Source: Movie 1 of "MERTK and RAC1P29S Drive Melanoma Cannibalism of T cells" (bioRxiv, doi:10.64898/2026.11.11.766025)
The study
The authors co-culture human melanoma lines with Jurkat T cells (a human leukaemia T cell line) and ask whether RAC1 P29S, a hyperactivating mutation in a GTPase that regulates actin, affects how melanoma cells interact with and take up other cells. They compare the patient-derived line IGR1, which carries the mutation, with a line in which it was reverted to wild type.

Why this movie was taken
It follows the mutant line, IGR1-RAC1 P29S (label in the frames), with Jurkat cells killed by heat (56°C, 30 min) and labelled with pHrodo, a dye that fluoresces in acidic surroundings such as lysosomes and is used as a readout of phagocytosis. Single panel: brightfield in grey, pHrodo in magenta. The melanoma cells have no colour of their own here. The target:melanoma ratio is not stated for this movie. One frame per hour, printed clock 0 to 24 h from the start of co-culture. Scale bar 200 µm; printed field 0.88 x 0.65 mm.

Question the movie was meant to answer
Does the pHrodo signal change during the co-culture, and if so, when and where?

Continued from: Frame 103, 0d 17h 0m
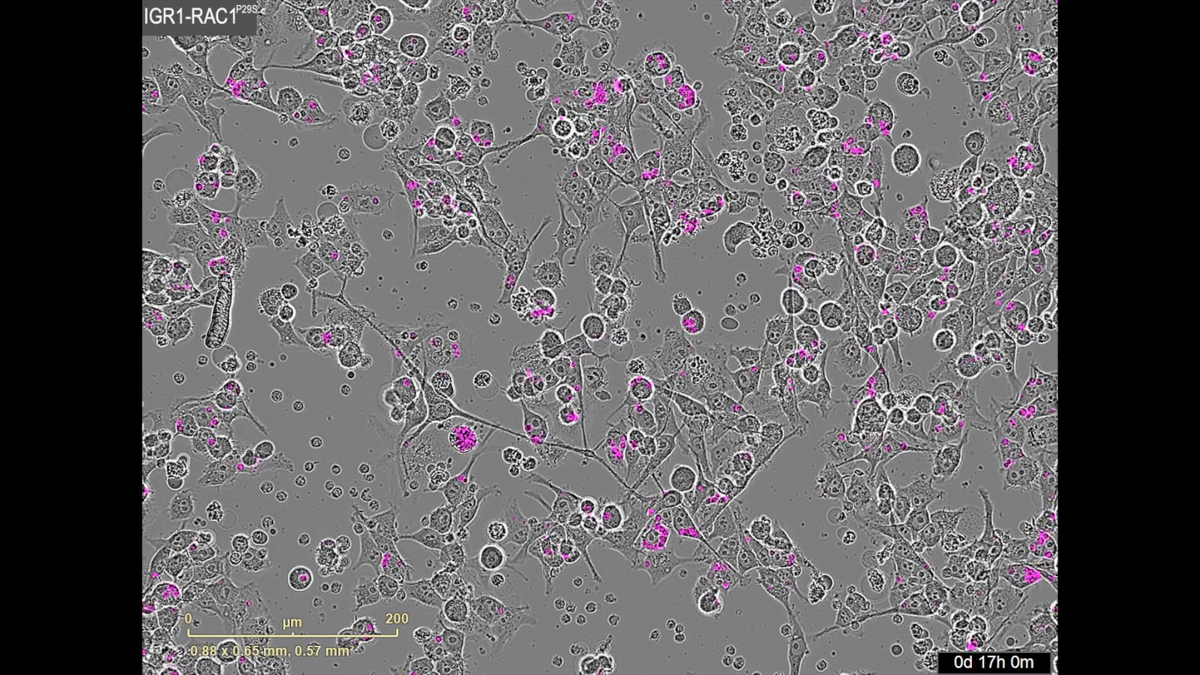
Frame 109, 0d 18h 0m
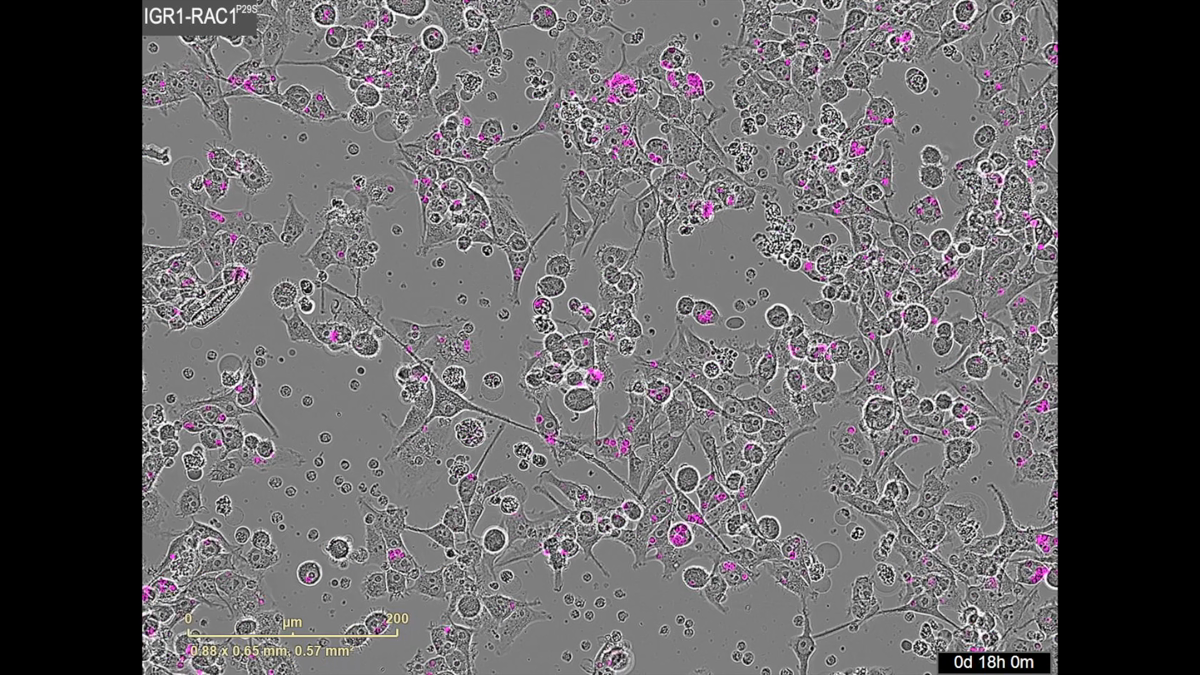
The most heavily loaded melanoma cell has probably begun to lose the acidity of its cargo. The packed sphere beside the long process is still a compact granular body in nearly the same place, but its pHrodo signal falls by more than 99% within the hour, leaving a few faint points, and its surface looks knobblier. If it is the same cell, failing proton pumps or leaking vesicles in a dying host would fit, since digestion alone should not neutralise the compartment. A focus shift could contribute, although other loaded cells stay bright. The signal can therefore fall while the cargo-bearing body remains. Total signal in the field drops by about a tenth in this hour, and this one body accounts for roughly 40% of the loss.

Elsewhere, cells keep their cargo acidic. The isolated sphere becomes oval with its signal inside, arguing against a fixed, arrested state. A flat, strongly positive cell in the lower central island gives way to a loaded sphere, probably by rounding.

The suspected mitotic cell, if still the same one, is round without its line and shows no clear division. The dark granular clump shifts against the neighbouring island; its crescent-shaped partner can no longer be traced.

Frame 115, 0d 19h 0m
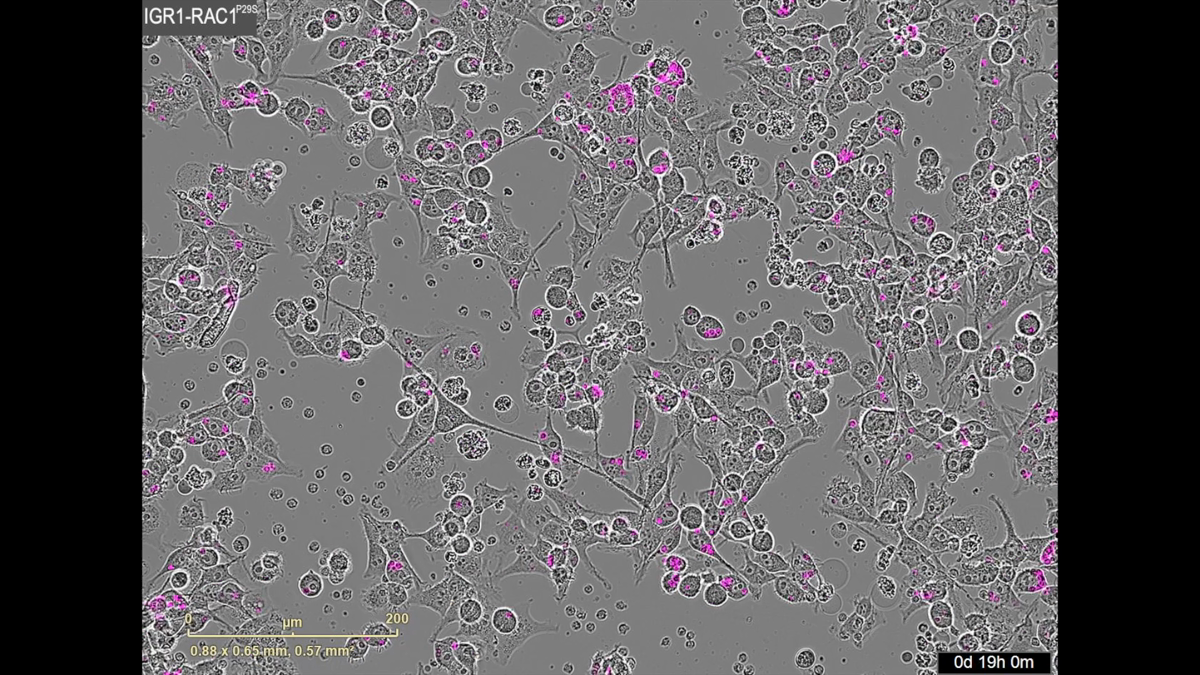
The drop in acidity in the packed sphere lasts: an hour later the granular body still sits beside the long process with only faint pHrodo points, which makes a brief focus shift less likely, though it does not show whether the host is dying. The isolated oval cell instead keeps several bright bodies, so loss of acidity is not a general result of rounding or carrying many targets.

A loaded melanoma cell has probably divided. The single loaded sphere in the lower island, about 25 µm across, is replaced by two loaded round cells about 17 µm across, and their pHrodo signals, shared about 60:40, add up to that of the sphere. Neighbours moving in remain possible, but would have to match its signal by chance. The unlabelled round cell suspected of mitosis also gives way to a close pair of small round cells.

Other cells reshape around their cargo. One in the central island probably rounds up into a bright-edged sphere with its signal gathered inside. In a strongly positive cell near the top, the signal now forms a ring around a clear centre, probably the nucleus, as expected for lysosomes packed around it. The dark granular clump thins into a chain along the neighbouring island, still without signal. Total signal shows no obvious gain.

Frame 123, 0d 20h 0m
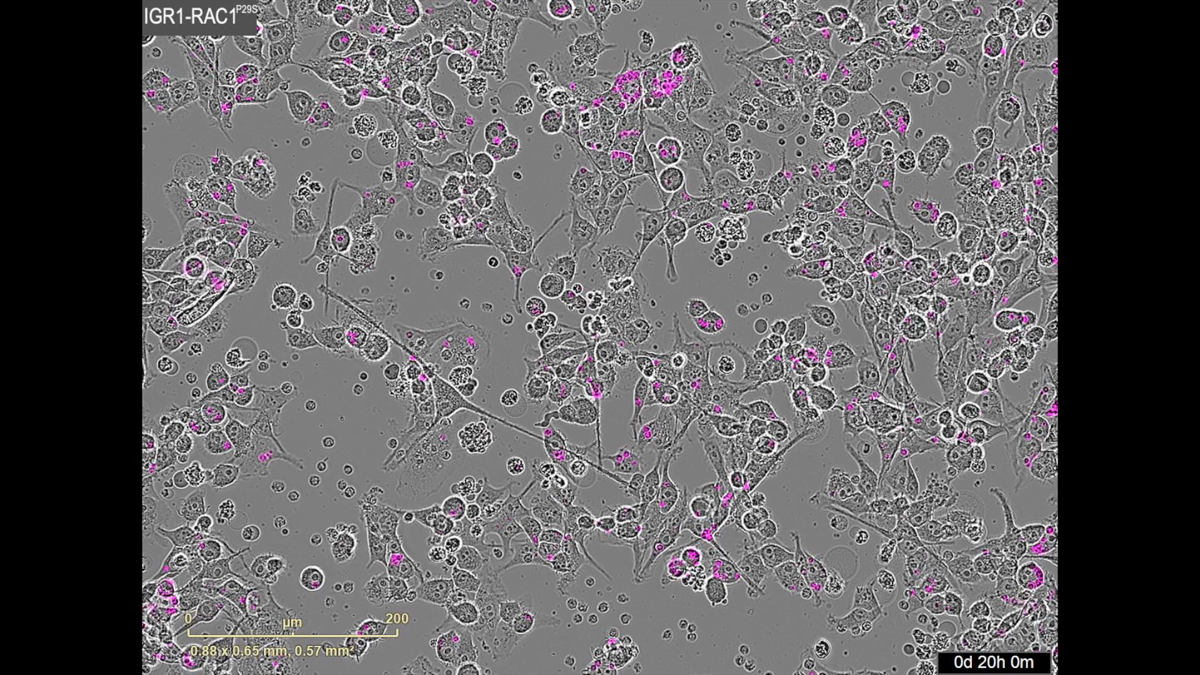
The melanoma cells keep rearranging cargo they have already acidified, with no obvious net gain in pHrodo signal. The compact, heavily loaded cell near the top probably re-spreads: its dense signal resolves into many separate round bodies across a flatter area, merging visually with the neighbouring ring-signal cell, whose clear centre is less obvious. Targets packed together in a retracted cell can therefore look fused and still be discrete, so bulk digestion remains unproven.

The bright-edged loaded sphere below it stays round with several positive bodies inside, while the cell it touches also rounds up; that neighbour was already present, so division is not needed to explain the pair. The isolated oval cell stays bright, its bodies now spread in an arc.

The packed granular body beside the long process has little or no signal left, and its knobbly outline fits, but does not prove, host death. The dark granular chain breaks into clumps, still without signal.

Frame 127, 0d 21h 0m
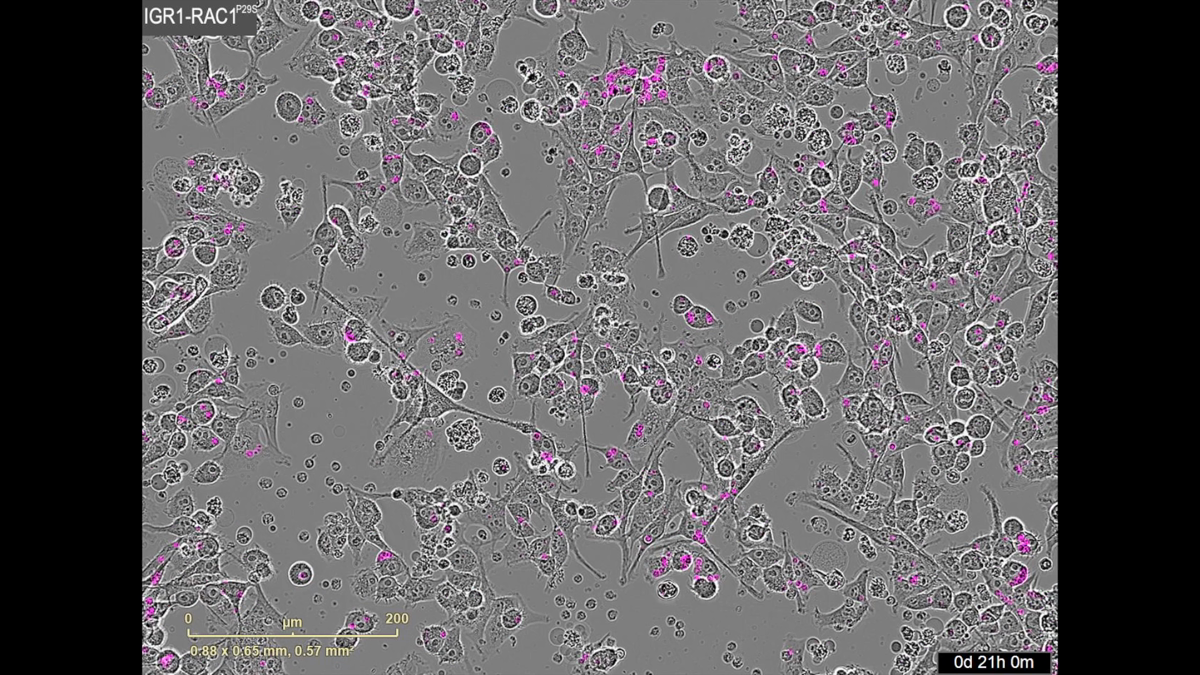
Mitosis remains a likely cause of some of the rounding, and cargo-bearing melanoma cells appear able to go through it. The bright-edged, loaded sphere near the top of the central island, round since 19 h, gives way to smaller round cells close together, with pHrodo signal in two of them. If this is one division, its acidified bodies were shared between daughters, which would spread cargo without new uptake; neighbours moving in remain possible in this crowded spot. The rounded cell it touched probably moves about 20 µm and now has a line across it, as expected for a metaphase plate, although a thin process passes close by and could give the same line.

The isolated oval cell flattens and grows pointed ends, its signal on both sides of a visible nucleus. It is re-adhering after about six hours, so it was neither dying nor permanently arrested. Loaded spheres in the lower island probably also spread, into an arched cell.

The packed granular body stays dark. Total pHrodo signal has drifted down to about a quarter below its maximum at 11-15 h, so losses now outweigh new acidification.

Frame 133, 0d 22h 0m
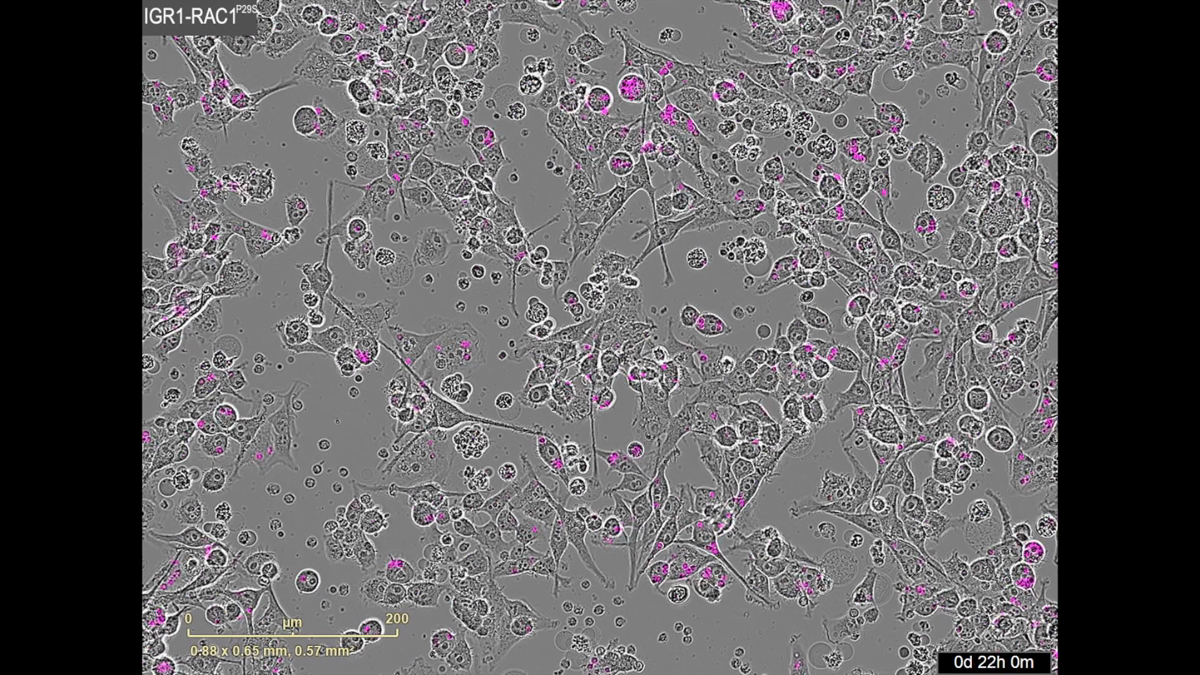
Rounding now sweeps through several loaded melanoma cells. The flat, densely loaded area near the top breaks up within the hour: a bright-edged sphere about 25-30 µm across now holds many small positive bodies, a rounded neighbour carries signal at its edge, and an elongated cell keeps a row of bodies. The cargo probably came from several adjoining cells, some retracting and others staying spread. Just below, a flat cell with scattered spots probably also becomes a loaded sphere. Mitotic entry would fit, but retraction alone could do this, and no plate is clear.

The supposed metaphase cell of 21 h gives way to two smaller cells lying side by side, partly spread and largely unlabelled. Division would fit, but a flat cell and a thin process overlap this spot, so neither the plate nor the daughters are certain.

The isolated oval cell keeps signal on both sides of its nucleus but looks only weakly spread. The packed body beside the long process remains dark. Total pHrodo signal keeps falling and is now about 30% below its maximum, and the brightest signal has shrunk most. Cargo is therefore being regrouped while some of it fades, through lost acidity, breakdown of targets or dimming of the dye.

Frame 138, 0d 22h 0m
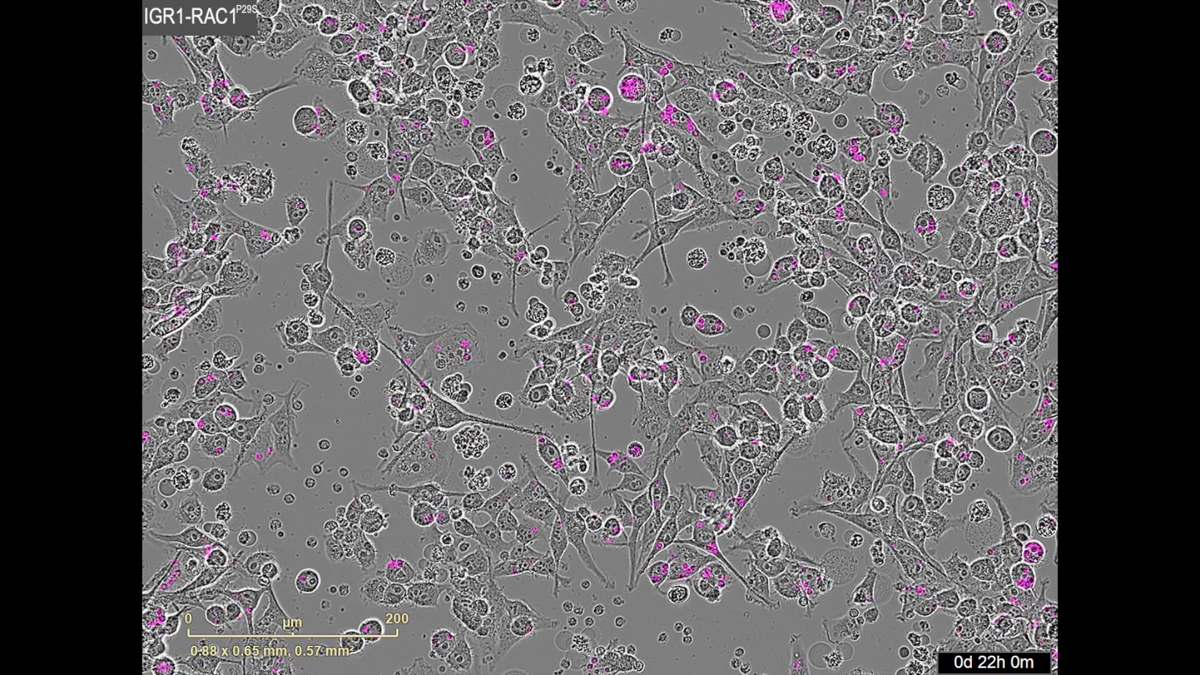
The melanoma cells and their cargo show no change here, because the printed clock still reads 22 h and no biological time has passed. The loaded spheres near the top, the weakly spread oval cell and the dark packed body beside the long process are all as described. Their sameness is therefore no evidence that rounding persists, that cargo stays acidic or that uptake has stopped.

The distribution of pHrodo at this time point still fits internal, acidified cargo: the signal lies mostly within or against melanoma cells, while most free Jurkat-sized bodies and several granular clumps remain dark. Whether the newly rounded, loaded cells divide, re-spread or lose their signal remains open until the next hourly time point.

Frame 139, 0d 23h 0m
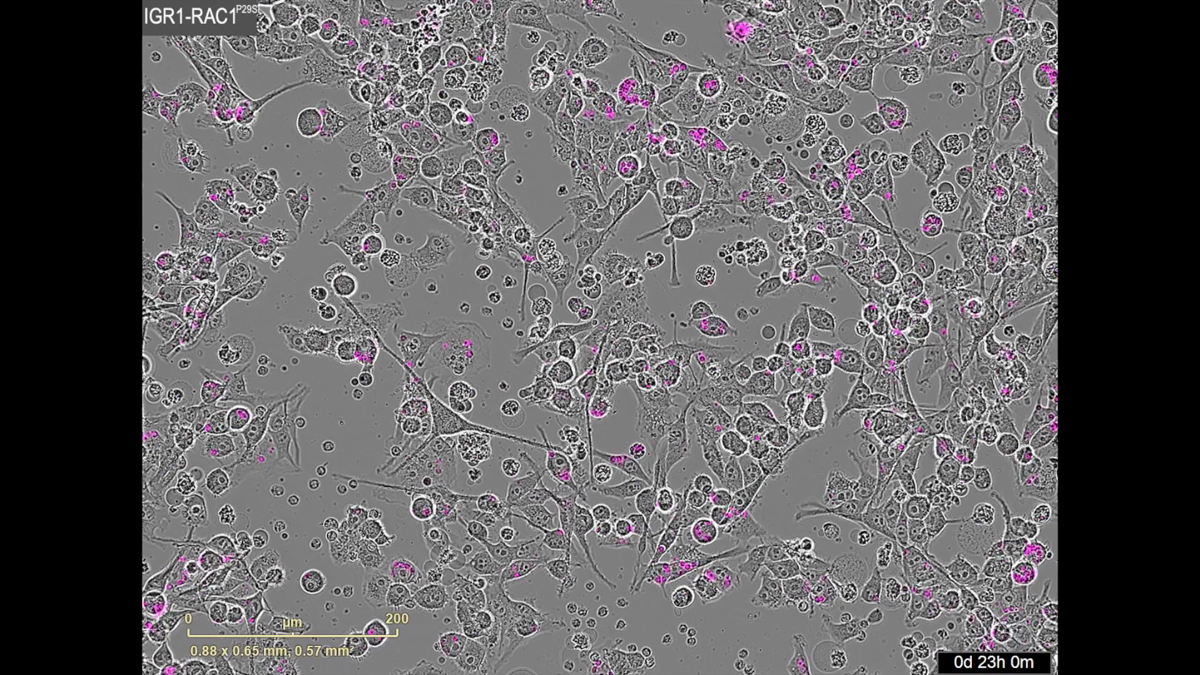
Rounding now also occurs in melanoma cells with little or no pHrodo signal, so cargo is not required for it. A spread cell at the central island's lower edge becomes an unlabelled sphere, its thin processes still in place, and the spindle-shaped cell at the upper end of the long process on the left probably does the same. Mitotic rounding or actomyosin retraction would fit, and neither shows a clear plate.

The bright-edged loaded sphere near the top loses its sharp rim, and its acidic bodies gather in a crescent beside a clear round area, probably the nucleus, so it is likely re-spreading. The neighbour already beside it makes division unnecessary. The loaded sphere below stays round with its cargo.

At the upper edge, a compact positive sphere is gone and an irregular positive mass lies about 45 µm away; movement, host breakdown or defocus could explain it. The packed body stays dark, the few remaining free Jurkat cells mostly do too, and total signal continues its slow fall, to about a third below its maximum.

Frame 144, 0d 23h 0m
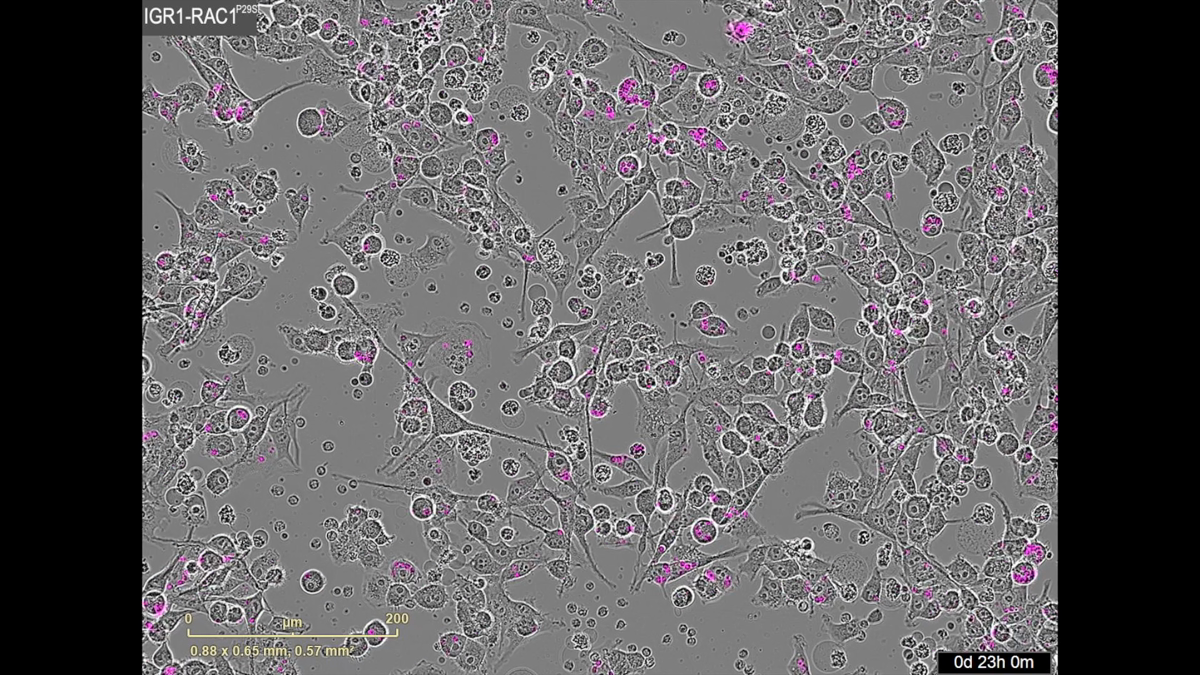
The melanoma cells and their cargo do not change here: the printed clock still reads 23 h, so no biological time has passed. The stillness says nothing about whether the newly rounded cells will divide or re-spread, or whether uptake has stopped.

At this time point the acidified cargo remains unevenly shared. In the gap beside the right-hand island, a rounded cell, probably melanoma, holds several pHrodo-positive bodies inside its outline, while a granular sphere of similar size close by has no signal. In the crowded cluster of rounded cells below, only small positive spots appear among many dark bodies. Rounding, granularity and crowding are therefore not enough to produce signal, which still fits acidification inside particular host cells. The dark granular bodies could be dying melanoma cells, clumped Jurkat cells or cargo that has lost its acidity; this time point cannot separate these.

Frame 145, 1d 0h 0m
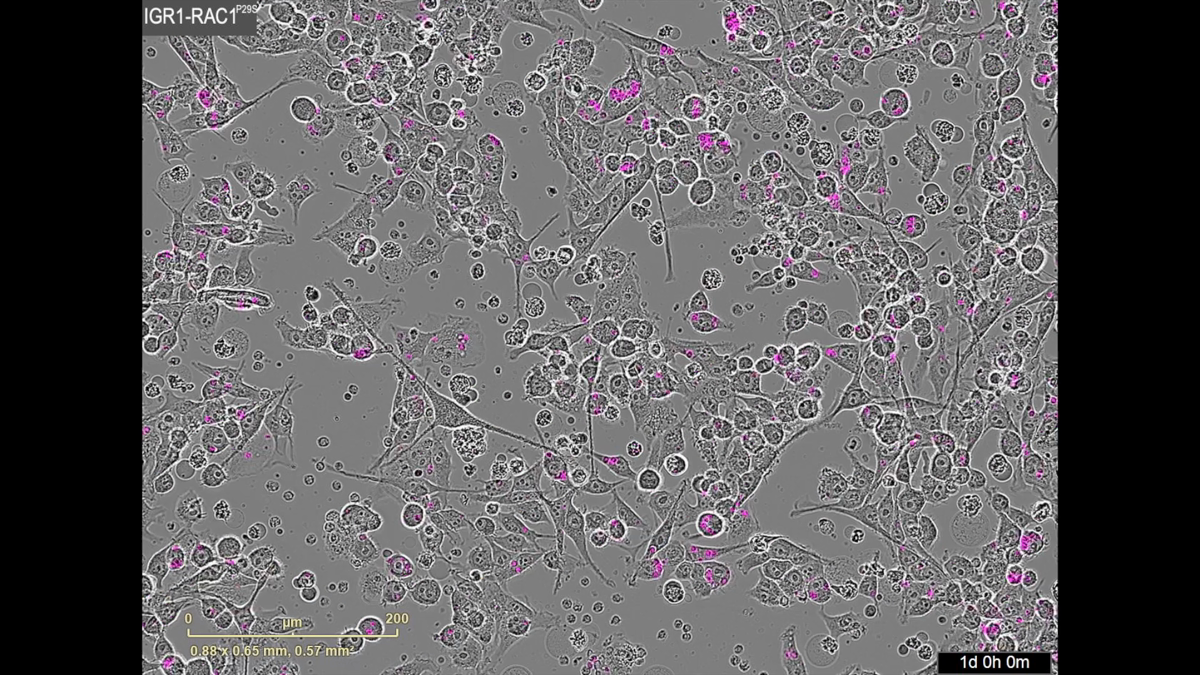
The melanoma cells end the day still cycling between rounded and spread shapes with acidic cargo inside. The loaded sphere in the central island gives way to two smaller round cells side by side, with nearly all the pHrodo signal in one. Division would fit, with cargo split unequally, but a neighbour moving in is possible. The cell above it with the crescent of cargo now lies spread, its bodies curved around the nucleus, which supports re-spreading. At the right, a loaded polygonal cell becomes a sphere.

The unlabelled sphere at the island's lower edge is gone, and a similar one sits about 40 µm away. The long process I assigned to it remains and runs to a neighbouring spread cell, so it probably belonged to that neighbour.

The packed body and the few free Jurkat cells left stay dark. Over 24 h, pHrodo signal rose within or against melanoma cells, most steeply in the first 8 h, levelled off at about 11-15 h, then fell by about a third. This fits uptake and acidification while prey lasted, followed by fading of cargo faster than new uptake replaced it. The reverted wild-type line in the companion movie stays almost dark for 24 h, which supports a role for P29S, although that field is denser and holds fewer targets.

